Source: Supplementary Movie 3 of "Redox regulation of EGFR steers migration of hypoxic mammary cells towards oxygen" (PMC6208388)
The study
The authors ask whether animal cells sense oxygen gradients and respond to them by moving. They plate a small drop of cells in a well and lower a glass coverslip over the cluster, so that the cells' own respiration uses up the oxygen in the little medium left around them.

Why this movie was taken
It is part of the basic description of the confinement assay, in MCF10A cells, an immortalised, non-transformed human mammary epithelial line. Two transmitted-light (bright field) views are side by side: left, confined under a coverslip (+C); right, not confined (NC). No fluorescent marker is shown. At the start the edge of a cell cluster is at the left of each panel, with mostly empty surface to its right. The printed clock runs from day 0 to day 2 (48 h); 97 frames fit the 30 min interval given in the methods. The length of the scale bar is not stated for this movie.

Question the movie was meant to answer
How do the cells at the edge of the cluster behave over two days with and without confinement?

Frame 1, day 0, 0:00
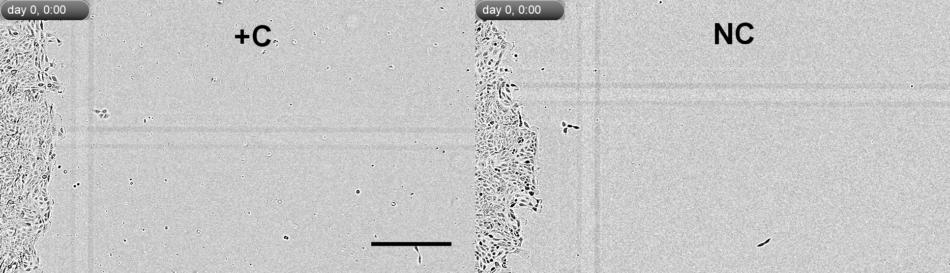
MCF10A cells are non-transformed mammary epithelial cells that hold together through cadherin junctions, grip the dish through integrins, and crawl by pushing out actin-driven lamellipodia. In other epithelial sheets, a free edge is itself a cue: cells facing open surface polarise outward and pull followers along, while crowding and division behind them add pressure. Outward spreading is therefore expected even without a chemical signal, which is why the unconfined cluster matters as a control. Under the coverslip, mitochondrial respiration should drain oxygen fastest where cells are packed, while it can be resupplied only by diffusion from the coverslip's rim. The cluster would thus build its own gradient, rising outward. Confinement could also deplete nutrients and trap waste or secreted factors, so this movie alone cannot isolate oxygen as the cue.

At time zero both clusters are dense sheets with ragged but still compact borders, and neither has a broad front of dispersed cells. In the unconfined close-up, several edge cells are elongated, some lying along the border rather than pointing outward, so they show no common outward orientation yet. The few cells ahead, including a group of four, probably settled there at plating. Any oxygen gradient is invisible in transmitted light.

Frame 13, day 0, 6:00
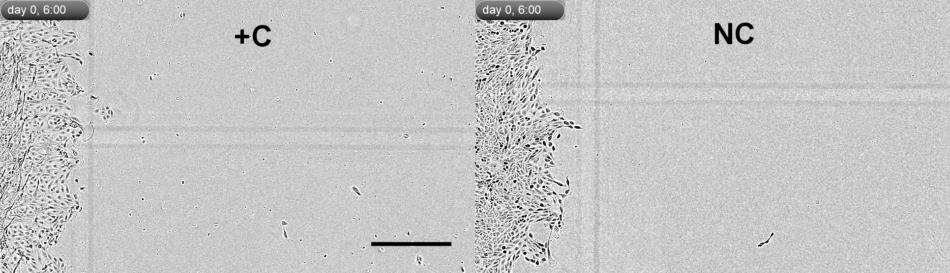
Both clusters are now spreading into open surface, so release from a free edge is enough to start outward migration. Their fronts gain about a third of a scale bar each in six hours, giving no clear confinement advantage yet. The confined margin starts slowly and makes about half of its advance in the last two hours, opening into a looser band of larger, more spread cells, while the unconfined front spreads steadily. A wait for oxygen to run down is an unlikely reason for that delay: in the same study's oxygen-sensor movie, a depleted centre with a steep rim forms within about half an hour. Recovery from coverslip placement, or time to adapt to low oxygen, could explain it.

The unconfined cells keep their junctions as they advance: by about 4 h those behind the edge align outward, and strands pull forward, leaving gaps between them. This suggests traction from leading cells transmitted to followers. The pointed finger is partly a merger, because the four-cell group ahead of the edge loosens, touches the sheet around 4–5 h and joins it.

Farther out, an unconfined pair barely travels. One of its cells rounds up around 4:30 and splits by 5:00, making a short chain of three or four by 6:00. These cells thrive without moving outward, consistent with cluster-dependent direction, though one small group proves little.

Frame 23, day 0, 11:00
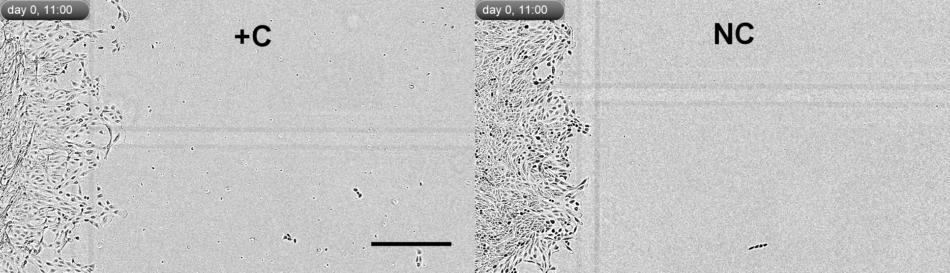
The two clusters begin to diverge: confined cells disperse outward, while unconfined cells advance mainly as a connected sheet. Under the coverslip, the border loosens into separated cells and thin strands, and its foremost cells gain more ground than the control's tips. Part of that lead is a merger, because the small group ahead of the edge is reached by about 9:30. Falling oxygen, sensed as a gradient, could bias these cells outward, but weakened adhesion or another effect of confinement would look similar.

In the unconfined sheet, the main finger gains little and broadens, while followers fill the bays and mostly close the enclosed gap by 10:00. That fits cadherin-coupled cells sharing traction, with crowding behind probably helping.

The distant confined cells barely travel, so confinement alone does not drive outward movement everywhere. The distant unconfined cells, now a chain of four, likewise stay in place.

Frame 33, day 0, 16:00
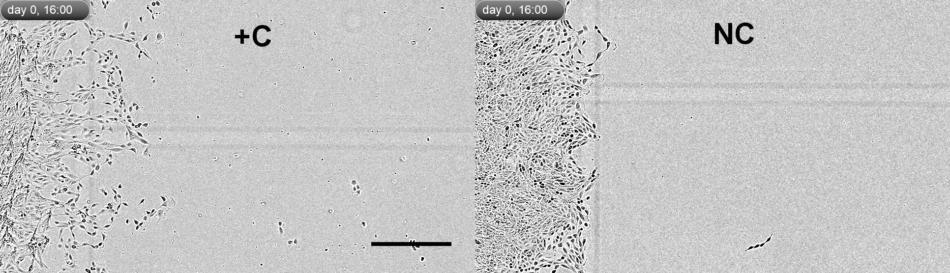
Confinement now produces clear dispersal: cells leave the dense cluster faster than followers replace them, so the margin thins as it advances. Under the coverslip, strands align outward from the packed interior, and the foremost loose groups gain roughly half a scale bar in five hours. This organised direction is what an oxygen gradient rising outward could provide, though depleted nutrients or trapped secreted factors could do the same. Many cells keep touching neighbours, so junctions are probably remodelled rather than simply lost.

Most of the unconfined front gains much less and stays continuous, and its main finger creeps. Its upper margin is an exception: from about 12:00 to 14:30 the sheet opens there, and cells with broad lamellipodia draw a thin chain outward about as far as the confined leaders. Loosening is therefore not unique to confinement; what differs is that it occurs along the whole confined front.

Distant confined cells still barely travel. One small group gains cells, probably by division, which argues against general toxicity.

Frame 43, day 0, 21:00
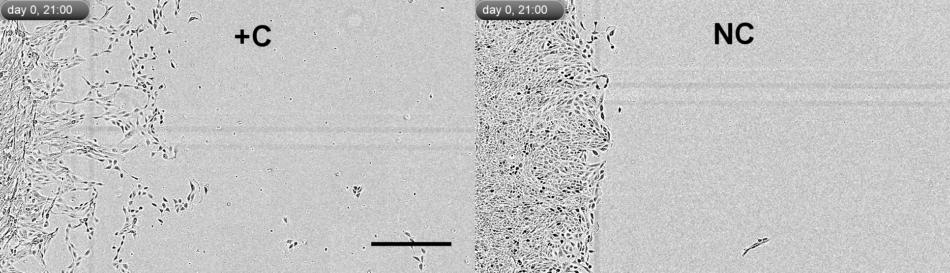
Under the coverslip, the dispersing cells gather into a leading band that pulls away from the cluster. From about 18:30, loose columns of cells line up ahead of a sparser zone crossed by a few strands, while the packed interior stays put. Most of the band gains about a third of a scale bar, and the lowest leaders somewhat more. A self-generated gradient could produce this pattern: consumption by the cells would keep a steep slope near the outer ones, while those behind sit in depleted medium with a weaker cue. That is a guess, and consumption of a growth factor such as EGF would predict the same band.

The unconfined sheet advances only slightly and shallows its bay, staying continuous. At its upper margin the chain breaks up, and the few cells left ahead make little net progress. A separate strand led by broad lamellipodia until about 20:00 then lies along the border. Loosening and protrusion alone therefore do not sustain outward travel.

Distant cells in both conditions remain nearly stationary.

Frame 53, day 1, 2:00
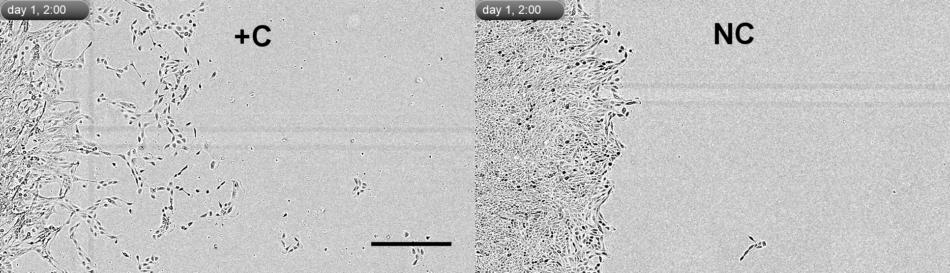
The confined band keeps migrating as a unit, so its outward bias persists after it has largely separated from the packed cluster. The band shifts by about 0.25–0.4 scale bar in five hours, its foremost cells by up to 0.5, with little sign of slowing, while the interior's strands fail to refill the sparse zone behind. Sustained travel fits a gradient that moves with its consumers: cells in the band probably deplete oxygen locally, keeping the better-supplied side ahead of them. Consumption of a growth factor remains possible.

The unconfined sheet advances about 0.15 scale bar and stays connected. By 22:30 an enclosed gap beside the main finger has closed, and the strand lying along the border is soon absorbed. Followers then align outward behind several small tips, one led by a broad lamellipodium from about 0:30, as expected for traction shared through junctions. The finger gains only about 0.15 scale bar. The lamellipodium-led tip above it gains about 0.4, as much as the confined band, but the rest of the margin does not follow at that pace. Confinement's effect here is therefore both separation and a faster advance of the whole front.

Distant groups barely travel.

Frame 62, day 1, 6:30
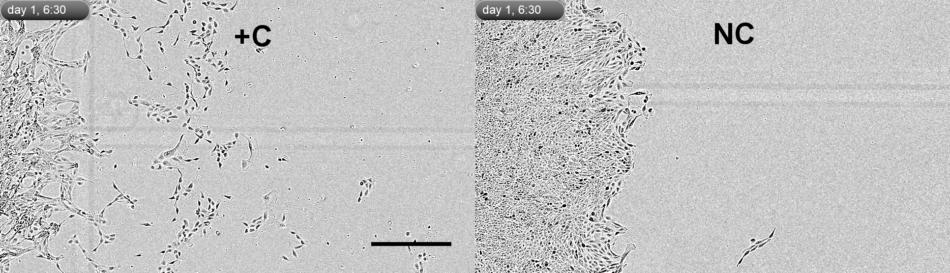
The confined band keeps moving outward while its supply from the cluster stays thin, so it still behaves as a migrating population rather than a sheet pushed from behind. In four and a half hours it shifts by about 0.3 scale bar in the upper part and 0.4 lower down, where its foremost cells near a small distant group. That pace is no slower than before. The packed interior barely advances, leaving the sparse zone open. Unequal gains probably reflect local differences in cell density and cue steepness. Oxygen or growth-factor consumption could still sustain the movement.

The unconfined sheet gains about 0.1–0.3 scale bar and recaptures cells ahead of it: the loose cells at its upper margin are rejoined by about 5:00, as followers align outward behind them. The tip led by the broad lamellipodium, just above the main finger, loosens into elongated cells framing a gap by 6:00, yet it gains little, while the finger itself grows blunt. Again, loosening alone does not produce dispersal.

The distant unconfined chain stretches after 5:00 without clear net travel, so these cells remain motile but lack a sustained direction.

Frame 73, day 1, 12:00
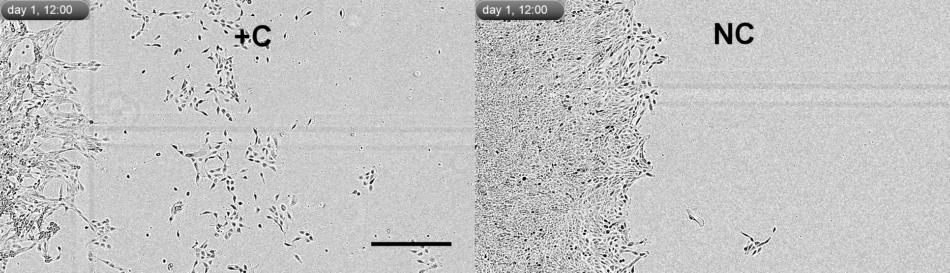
The confined band breaks up from columns into small islands and scattered cells, yet it keeps its outward drive, so direction does not depend on continuous contact along the band. Its middle gains about 0.4–0.5 scale bar and a few scouts run ahead. The upper part gains about 0.3, and the lowest leaders also gain about 0.3 and reach the small distant group ahead of them. A cue carried along by the band's own consumption could keep separate islands on the same course. The packed interior still does not refill the sparse zone. Holes widen between its cords, and a dense clump of rounded cells stands out in its lower part by about 9:00, possibly a sign of stress in the most depleted region.

The unconfined sheet gains about 0.1–0.2 scale bar and levels its front: followers reach the loosened tip above the main finger by about 10:00. A gap opens behind the upper margin around 9:00, then partly closes as cells stay linked around it. One exception is informative: a cell stretches from the lower margin by 8:00, trails a thin tail at 9:00, detaches by 9:30 and travels about 0.3 scale bar outward between 10:00 and 12:00. Unconfined cells can therefore escape and crawl quickly; what they lack is a sustained, population-wide bias.

The distant unconfined chain gathers into a branched group, and the larger distant confined group stays nearly in place.

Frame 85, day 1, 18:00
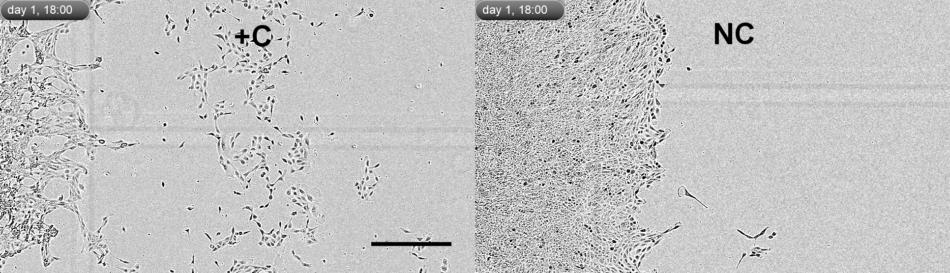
The confined band is still migrating outward after nearly two days while its cells rejoin into a network. The upper column and middle island each gain about 0.4 scale bar. The rear keeps pace in the middle and lower parts, but in the upper part it gains only about 0.2, so column and rear island draw apart. From about 15:00, columns and islands link into open rings and chains, bridging the gap between the upper and lower parts by about 17:00. Dispersal therefore probably involves exchangeable junctions rather than a permanent loss of adhesion. Rounded cells and close pairs suggest that some divide, and the number of cells ahead of the cluster rises although few leave it, which argues against general exhaustion. A gradient maintained by the band's own consumption still fits, but does not identify oxygen.

The unconfined sheet fills its bays and advances by about 0.1–0.25 scale bar, most at its lower margin, where a strand extends after about 15:00. Its escaped cell stretches by 14:00, then reverses: by 18:00 a broad lamellipodium faces the sheet and a long tail trails away. It crawls well but holds no outward direction. The distant confined group stays put.

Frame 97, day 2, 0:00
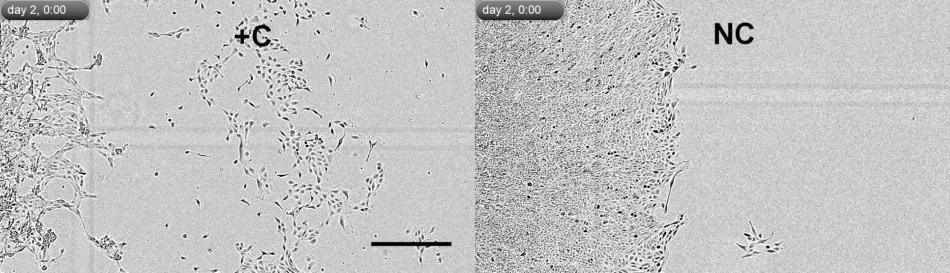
After two days, the confined cells still migrate outward as a linked band, far ahead of a cluster that barely feeds it. The main front gains about 0.3–0.4 scale bar and closes on a group ahead that moves only about 0.1. The upper rear of the band lags further, so the network stretches around an open ring. Less of the cue probably reaches cells behind active consumers. Many strands from the cluster stall or end in clumps of rounded cells, possibly stressed by depletion.

The unconfined sheet gains only 0.1–0.3 scale bar and levels its front. Its packed region reaches closer to the edge, as division and crowding would produce. The escaped cell returns to the sheet by about 21:00, and an elongated cell, probably the same one, then lies along the border. The distant chain gathers into a compact star without clear net travel.

Confinement thus adds sustained outward dispersal to ordinary free-edge spreading. Oxygen is a plausible cue: the study's oxygen-sensor movie shows a steep rise at the rim of a depleted centre, and later work on MCF10A describes that gradient moving outward with the cells [PMC9667613]. Imposed gradients and tests of other depleted factors are still needed to establish the cause from this movie.

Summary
MCF10A cells crawl by actin-driven protrusion, grip through integrins and share traction through cadherin junctions. At day 0, 0:00 both clusters are dense sheets, and by 6:00 both spread similarly, as a free edge alone can cause. They diverge by 11:00: confined cells loosen along the whole margin, while unconfined cells stay mostly connected. From about 18:30 the confined leaders form a band that separates from the packed interior. It keeps travelling through day 1, 2:00 and 12:00 without clear slowing, about twice as fast as the control front after day 0, 21:00. It breaks into islands by day 1, 12:00, which later rejoin into a network, ending about 3.5 scale bars beyond the starting edge. The unconfined front advances about 2, filling gaps as its interior packs more densely.

Respiration under restricted resupply probably makes oxygen rise outward, and the band's own consumption could carry that gradient along. The study's oxygen-sensor movie shows a depleted centre with a steep rim within about half an hour, and later work describes MCF10A migration up such a gradient, dependent on respiration, reactive oxygen species and EGFR [PMC9667613]. Oxygen was not measured in this movie, however, and consumed growth factors or trapped secreted products could guide cells similarly.

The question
The movie answers the descriptive question clearly. Confined edge cells leave the cluster as a loose band that migrates outward for two days, with a sparse zone behind; unconfined edge cells advance less far as a cohesive sheet. The frames at day 0, 11:00 show the divergence, day 1, 2:00 the separated band, and day 1, 12:00 and day 2, 0:00 its persistence against the levelled control front. The difference is not simply speed: single unconfined tips sometimes matched the confined leaders, but only confinement kept a whole population moving outward. Why cells disperse is answered only partly. The pattern fits a self-generated oxygen gradient but cannot identify oxygen, and this is one field per condition.

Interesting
First, confined islands relink into rings and chains after about day 1, 15:00. Junctions are probably exchanged rather than permanently lost, as a full epithelial-mesenchymal transition might require. I am fairly confident of the relinking, less of the mechanism; live E-cadherin imaging and vimentin staining would test it.

Second, a distant confined group grows from one visible cell to about twenty yet stays nearly in place, even as the band nears it at day 2, 0:00. It may sit where the cue is flat, or be too small to make its own gradient. Confidence is moderate; oxygen-sensing films and seeded groups of different sizes and distances would distinguish these. Following it longer would show whether the arriving band recruits it; the leaders had already reached a smaller group by about day 1, 12:00.

Third, strands left at the confined cluster stall, with clumps of rounded cells standing out from about day 1, 9:00. These may be stressed, dying or dividing cells, or cells too oxygen-starved to crawl. Confidence is low; death and hypoxia reporters, and reoxygenation by lifting the coverslip, would help.

